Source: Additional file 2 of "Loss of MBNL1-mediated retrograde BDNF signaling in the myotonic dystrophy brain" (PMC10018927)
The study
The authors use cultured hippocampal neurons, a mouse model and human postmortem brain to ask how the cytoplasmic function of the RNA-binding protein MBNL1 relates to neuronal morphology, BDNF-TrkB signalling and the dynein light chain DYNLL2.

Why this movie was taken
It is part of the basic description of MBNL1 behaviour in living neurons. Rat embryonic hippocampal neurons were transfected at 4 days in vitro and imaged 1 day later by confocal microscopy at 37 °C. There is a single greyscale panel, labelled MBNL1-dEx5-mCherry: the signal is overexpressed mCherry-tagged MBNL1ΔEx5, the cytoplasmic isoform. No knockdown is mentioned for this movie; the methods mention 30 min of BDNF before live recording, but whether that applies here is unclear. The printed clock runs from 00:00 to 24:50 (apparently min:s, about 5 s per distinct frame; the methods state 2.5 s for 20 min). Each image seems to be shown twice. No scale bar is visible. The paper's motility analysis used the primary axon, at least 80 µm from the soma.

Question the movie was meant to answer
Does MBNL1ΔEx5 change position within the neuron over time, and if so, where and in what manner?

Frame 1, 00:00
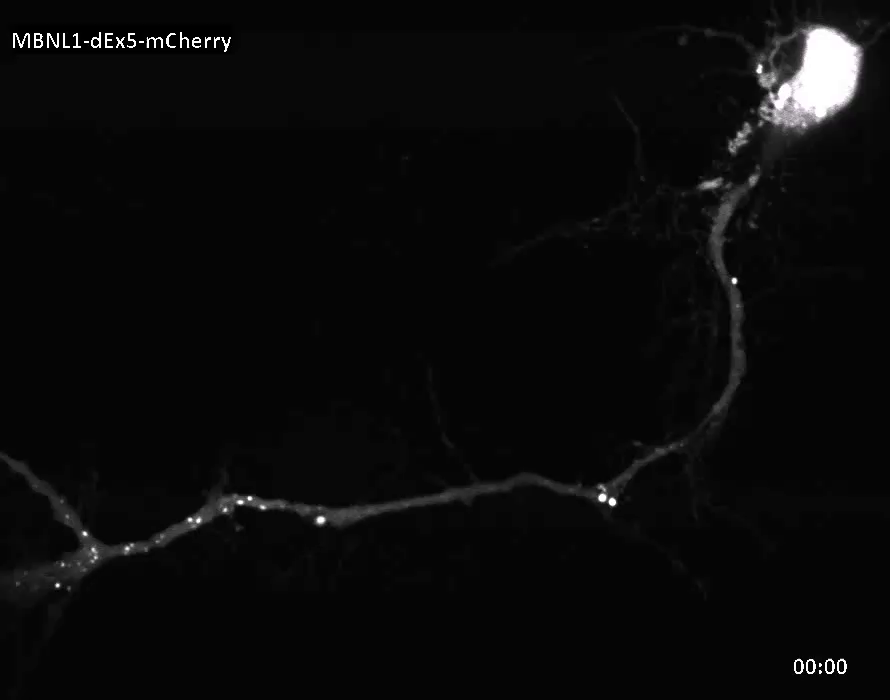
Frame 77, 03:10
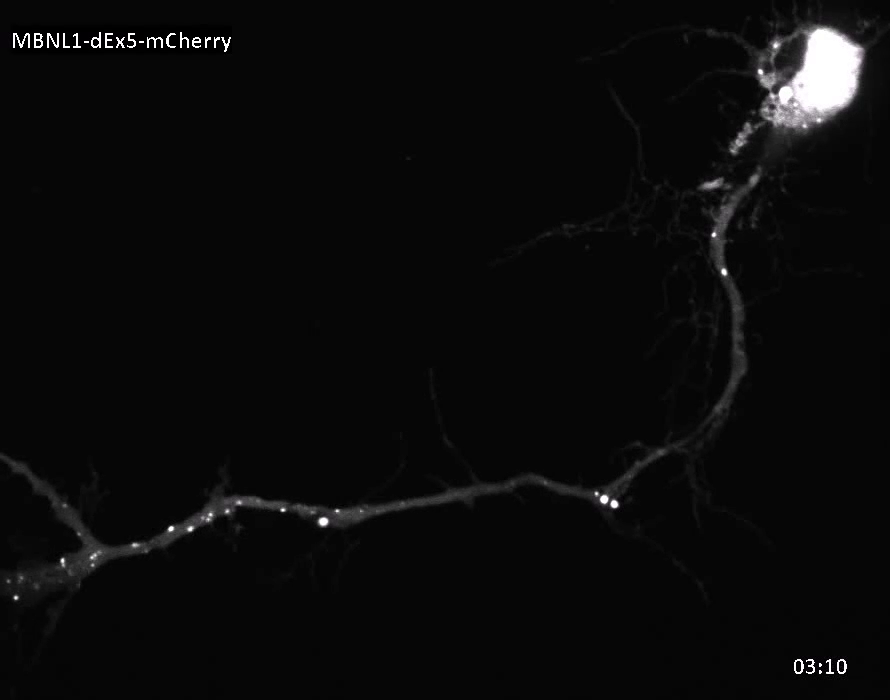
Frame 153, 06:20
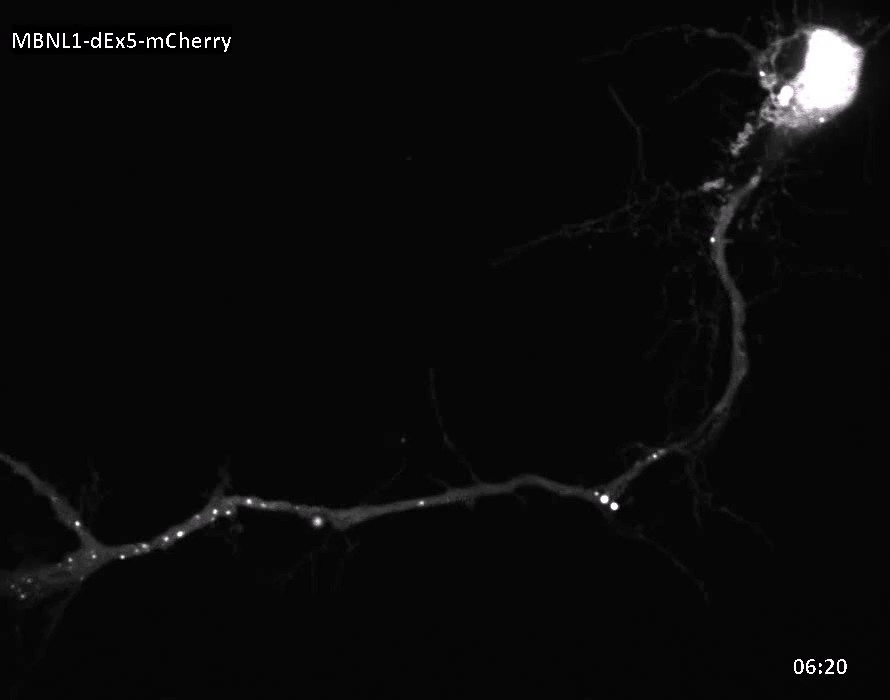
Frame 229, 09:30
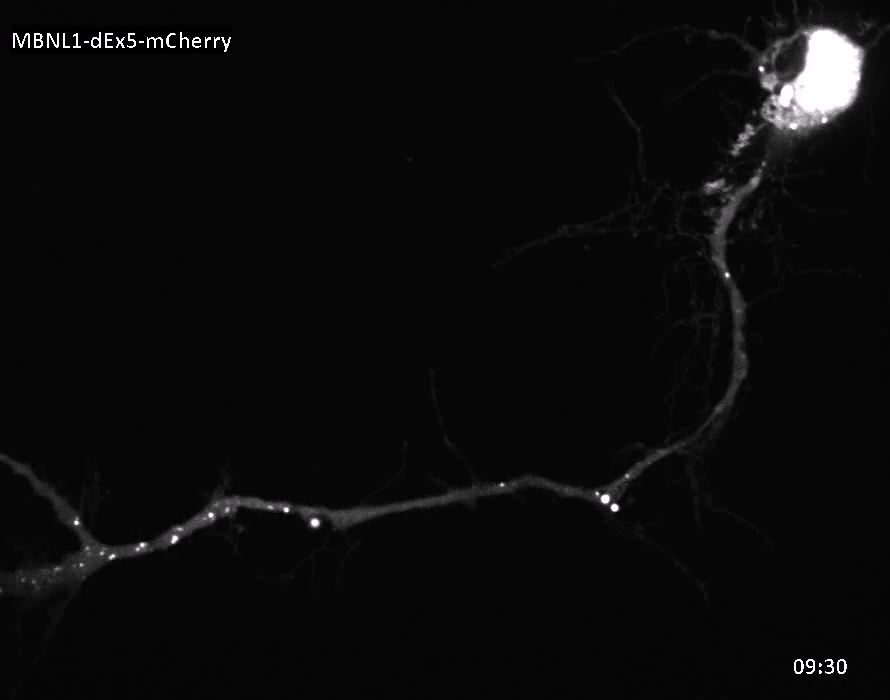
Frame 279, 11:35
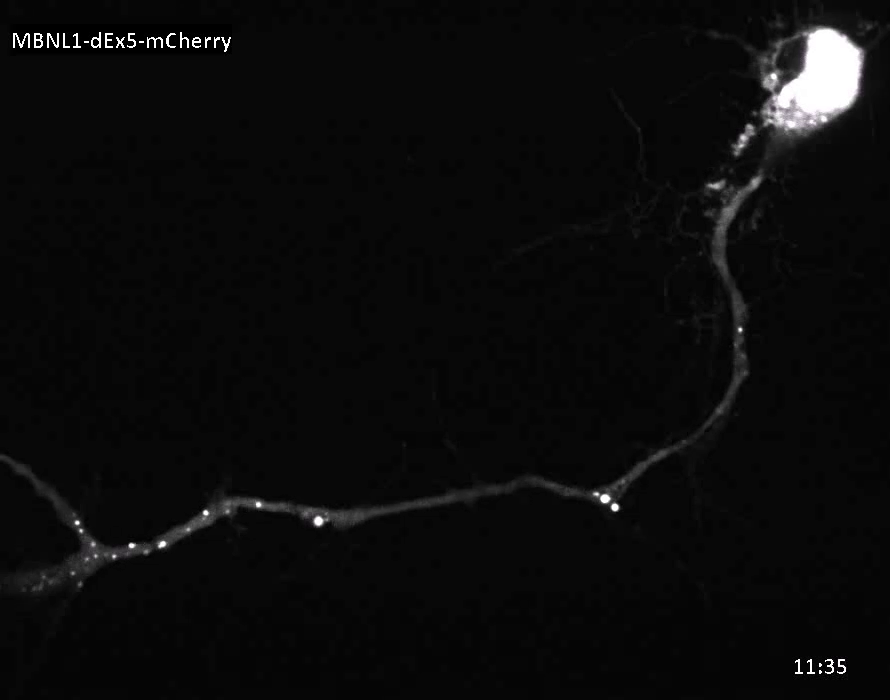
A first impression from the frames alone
Bright proximal puncta shuttle for the whole movie without being seen to leave toward the distal process. Frames: bright proximal puncta run outward twice (to 02:45 and to about 12:30). Each turns back before the side branch, the later run close to a slight swelling of the shaft. The granule loaded near 18:20 also parks within this stretch. No bright proximal punctum is followed across to the distal shaft, though dimmer puncta do appear just before the side branch. Established: the axon initial segment can halt or reverse some cargoes. Inference: this stretch could be a young initial segment or another local checkpoint that limits delivery. Axonal identity, distance from the soma and initial-segment markers are all missing, and 25 minutes in one cell is short.

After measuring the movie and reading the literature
Bright MBNL1 spots shuttle while others pass
In one neuron, three very bright MBNL1 spots stayed near the cell body for as long as each was followed within the 25-minute movie, two of them running out and turning back, but one fainter spot clearly passed through the same stretch and a second probably did, so the movie does not show a general barrier.

The first reader saw bright MBNL1ΔEx5-mCherry puncta run out from the cell body, turn back twice and not leave, and suggested a young axon initial segment or another checkpoint. The tests that would decide this (initial-segment marker, axon identity, scale, more cells) cannot be run on this movie, and one measurement goes partly the reader's way.

The shuttling is real. In drift-corrected kymographs, three bright puncta stay proximal and none was followed past s=180 px. One runs out to about s=158 at 02:45 and returns. A second reaches s=180 by about 12:25, returns by 15:45 and ends parked at about s=103. The third enters at about 19:10 and stays near the soma.

But the stretch is not closed. From 11:35 to 12:20 a dimmer punctum travels from s=165 to 369 px in 45 s, passing the bright one's later turning point (frames 279-297). A second probably passes at 05:05-06:15: a faint chain leads to a clear punctum moving from s=237 to 315, where its contrast is near that of the bright ones. The automated crossing search only weakly supports these.

Reversals give a mixed answer. The first tracker broke the proximal tracks, so I redid the count with complete ones. Reversals of at least 10 px are not in excess proximally (1.95 per 100 px, 16 events, against 2.95, 64 events, distally). Larger ones are: 1.10 (9 events) against 0.60 (13) at 20 px, and 3 events against 1 at 40 px. Fragmented distal tracks undercount large reversals, by an amount I did not measure. The bright puncta also turn at several positions, not at one line. A barrier-free bootstrap of their own steps stays below s=200 in 72-77% of runs and below the side branch in about 99%, so no checkpoint is needed; being built from the same tracks, it cannot exclude one.

The best reading, at about 75%, is ordinary stop-and-go bidirectional transport. The source paper cites this movie for MBNL1 moving 'bidirectionally within a certain range', with 12.4% bidirectional in Fig. 3a. Another group reports bidirectional movement of exon-5-lacking MBNL1 granules in axons and dendrites. Initial-segment mechanisms are known for other cargoes.

What is left is whether the brightest puncta are held back selectively: 0 of 3 passed, in one cell. Whether they are RNA granules, lysosomes or aggregates is untested. The other movie shows DYNLL2 and cannot repeat the test.

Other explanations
1. Early axon initial segment or another local checkpoint returning MBNL1 cargo (about 8%). For: two large outward runs return in the proximal stretch; large-reversal excess there. Against: other puncta pass; no common turning line; no marker; polarised sorting precedes the initial segment in development, and lysosomes and autophagosomes are largely unpolarised (review).

2. Brightness- or size-selective confinement (about 12%). For: 0 of 3 brightest passed while a clear passer was 3-8 times dimmer; large-reversal excess. Against: n=3; the punctum parked at s=315 is near B's contrast, though its proximal origin is only probable; bright puncta are abundant distally.

3. Artefact of drift or display (about 3%): drift is small and smooth; movements are many times larger.

4. Puncta are lysosomes, autophagosomes or aggregates containing overexpressed mCherry fusion (about 40%; a separate question of identity, compatible with any of the above). Untested in this movie.

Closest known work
Nearest: PMC10018927 (source, opened): this same movie is cited for bidirectional movement within a range. Left over: only the position of this behaviour close to the soma and the contrast between bright and dim puncta, in one cell.

PMC10256740 (opened): EGFP-MBNL1 lacking exon 5 makes directed bidirectional movements in axons and dendrites of 8 DIV neurons with no directional preference. Same protein and behaviour; recordings of 1-2 min; no proximal analysis in the passages read.

PMC6639396 (opened): RNA granules patrol dendrites multidirectionally, half stationary, some reversing at branch points. Same kind of motion, other cargo.

PMC5581344 (opened): myosin-V arrests engineered cargo in the initial segment but does not return it.

PMC4814528 (opened): review of the pre-axonal exclusion zone and of retrieval at the initial segment of somatodendritic organelles.

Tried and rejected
First reversal count: 1.26 per 100 px proximally against 1.8-3.9 beyond s=500 at the 10 px threshold, but 0.42 against 0.16-0.98 at 20 px; its tracker broke the proximal tracks and missed A's 02:45 turn, so it was replaced by a check. First bootstrap (56-70% below s=200) replaced because the follower lost parts of A and B. Automatic line search: close to the shuffled null, direction ambiguous. Automatic crossing linkers: the strict one found none, the looser one started on the 11:35 event but jumped to a stationary spot. Following the 12:20 punctum past the bright pair: spots emerge at s=395-415 but identity is lost. First shMBNL1 tracing failed and was redone. Searches for MBNL1 at the initial segment found no matching paper.

